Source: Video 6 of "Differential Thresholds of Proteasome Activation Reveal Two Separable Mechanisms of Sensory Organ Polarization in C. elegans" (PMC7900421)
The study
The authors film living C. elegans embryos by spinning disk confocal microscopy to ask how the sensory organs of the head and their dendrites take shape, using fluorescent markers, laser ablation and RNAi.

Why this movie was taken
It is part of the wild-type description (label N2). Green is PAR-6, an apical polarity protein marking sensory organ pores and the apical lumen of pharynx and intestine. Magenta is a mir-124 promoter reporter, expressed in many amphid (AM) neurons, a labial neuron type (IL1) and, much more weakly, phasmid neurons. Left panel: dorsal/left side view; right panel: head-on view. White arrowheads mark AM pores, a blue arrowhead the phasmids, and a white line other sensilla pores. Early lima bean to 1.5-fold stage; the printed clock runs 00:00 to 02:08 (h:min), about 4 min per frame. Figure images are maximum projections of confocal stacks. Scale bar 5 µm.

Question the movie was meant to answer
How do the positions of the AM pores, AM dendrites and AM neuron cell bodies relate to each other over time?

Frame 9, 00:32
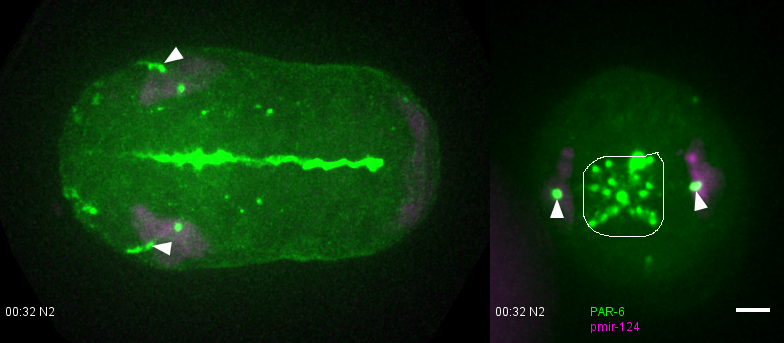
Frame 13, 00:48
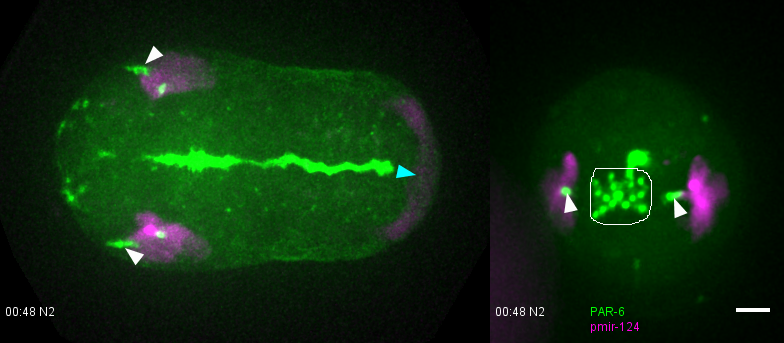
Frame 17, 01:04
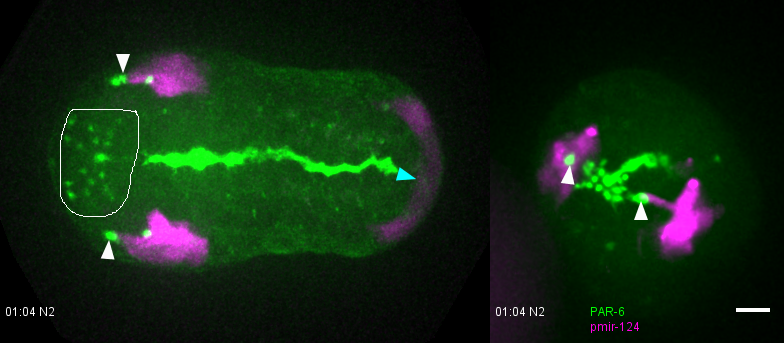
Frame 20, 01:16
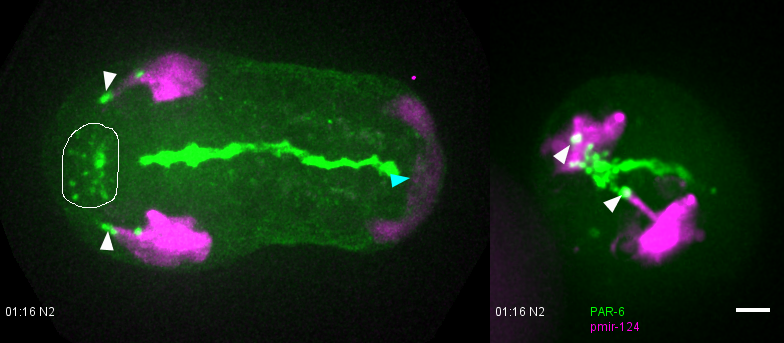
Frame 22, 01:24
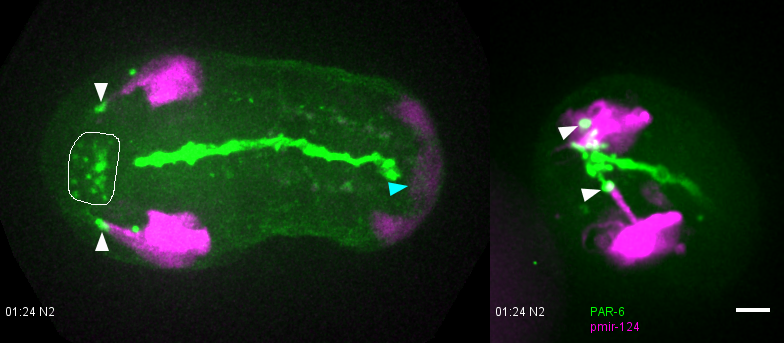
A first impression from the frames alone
A reporter-free PAR-6 lobe points ahead of the dendrite tip toward the sensilla array from the start of dendrite extension. Seen: at 00:36 a thin PAR-6 extension reaches inward from this pore. From 00:44 to about 01:08 the pore has two parts, a leading PAR-6 lobe without reporter and a trailing lobe overlapping the reporter-filled tip. By about 01:04 the leading lobe almost touches the array. The notes recorded PAR-6 ahead of reporter only at the end. Established: the mature pore is lined by sheath and socket glia, and the reporter marks only some amphid neurons. Inference: glial, unlabelled neuronal or skin-associated apical surface may lead, with these neurites following. That would fit towing through a leading partner, although a tilted elongated pore would look similar.

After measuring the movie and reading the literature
Glial pore may lead the growing nerve ending
In all 6 measurable intact pores of the worm embryo's main head sense organ, the front of the polarity-marked pore lay ahead of the labelled nerve endings while these were drawn toward the mouth, by roughly one micrometre in most measurements; this fits a supporting-cell channel being pulled first, but which cell owns the front was not tested.

First, what could not be tested: no glial or all-neuron marker is present and only projections are available, so neither the owner of the leading signal nor its role in pulling can be shown here.

The amphid is a bundle of sensory dendrites ending in a channel made by two glia, sheath behind and socket in front. Its dendrites lengthen as their ends are drawn forward while the cell bodies stay put. The question was whether PAR-6 at the pore sits on the labelled dendrite tips or ahead of them.

It extends ahead. From clock 00:36 the head-on pore is an elongated green body, bare of reporter at its inner end and overlapping the dendrite tip at its outer end. Over frames 11-17 it is 2.1-2.7 µm long and 41-53% of its area is reporter-free. Counting all measurable intact pores here and in Video_7, the lead is positive at half maximum in 6 of 6 pores and 30 of 30 pore-frames. 'Two lobes' overstates the shape.

Its size is uncertain. At a low reporter threshold 28 of 30 values are positive; two in the dorsal panel are negative. In frame 15 strict thresholds leave 0.15 µm. The laser-ablated remnant still shows 0.47-0.79 µm at half maximum, so part of the lead may be blur or saturation, and a few intact values do not clearly exceed that. At R>25 the remnant falls to -0.13 to 0.27 µm while the opposite pore keeps 1.29 and 0.94 at frames 7 and 10, which argues against a channel shift; but the remnant is dimmer and its reporter brighter.

Who owns the front? Probably the socket channel. The authors call PAR-6 pores socket cells and model towing through socket junctions. Electron microscopy at about 400 min shows a socket channel devoid of neuronal processes and tied to dendrite tips by filaments. In one RNAi pore in Video_8 the bare anterior piece moves on while the posterior piece stays. Against this, the paper's table records thin dendrite bundles reaching the anterior piece in some embryos, the reporter misses some amphid neurons, and Fan et al. place PAR-6 at dendrite tips.

The observation is real and largely expected from known anatomy. The source reports splitting and socket identity; in the text and Figs 4, 5 and 9 that I read, it does not describe or measure the bare front in wild type. What is left as new is a live offset in six pores. A socket membrane marker with an all-neuron marker, in 3D, would decide ownership.

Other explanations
1. Unlabelled amphid neurons' tips make up the lobe (about 18%). For: the reporter marks many, not all, amphid neurons; PAR-6 is in dendrite tips; thin bundles reach the anterior piece in some depleted embryos. Against: EM shows an empty socket channel ahead of the tips.
2. Labelled neurites' own apical tip with too little reporter, plus GFP saturation (about 10%). For: the number depends on threshold, 2 of 30 low-threshold values are negative, reporter is weak in several pores, and the remnant keeps 0.47-0.79 µm at half-maximum. Against: lobe area is 40-50% of the pore even in bright head-on frames; one pore separates into two pieces.
3. Channel shift, motion between channels, or tilt as the whole cause (about 3%). For: all measured lobes point broadly left in the image. Against: at R>25 the ablated remnant, pointing the same way, has -0.13 to 0.27 µm while the opposite pore at frames 7 and 10 has 1.29 and 0.94; dorsal and head-on views agree. Weakness: remnant dimmer, measured at a lower green threshold, with brighter reporter.
4. Epidermis (hyp5/hyp4) or a neighbouring sensillum (about 4%). For: the lobe nearly touches the array from frame 17. Against: in Video_3 the pore is a spot at the traced epidermal edge, and the lobe is on the pore before contact.

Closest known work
Nearest: PMC3153439 (Oikonomou 2011; opened, passages). Same: socket channel devoid of neuronal processes, linked by filaments to the dendrite tips, at 400 min. Differs: fixed EM, no PAR-6, no link to towing over time. Left as new: only the live wild-type offset in 6 pores.
PMC6400498 (Fan 2019; opened, passages): rosette with sheath and socket, PAR-6 at vertex and dendrite tips, vertex carried by hyp5. Differs: no offset in the passages read.
PMC7900421 (source; opened): socket identity, towing, anterior/posterior splitting.
PMC8221789 (DYF-4; opened, passages): proximal sheath, distal socket; no live PAR-6 order in the passages read.
PMC12675366 (review; opened, one passage): socket forms the distal tip of the tube.
Low et al. 2019 (cited): not found, not read.

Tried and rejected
A second PAR-6 spot inside the magenta mass in the dorsal panel was considered as the trailing lobe and rejected: it stays behind as the pore leaves, perhaps the deirid pore (inference). Because such a spot exists, the posterior piece of the split pore in Video_8 rests on the authors' identification; I did not track it separately. A trend of the lead over time was rejected: scatter and merging are as large. Head-on frames 20-23 were discarded for merging. The opposite head-on pore is end-on. A thin PAR-6 line from pore toward other sensilla in Video_7 frame 1 was not pursued. Video_8 was not quantified.

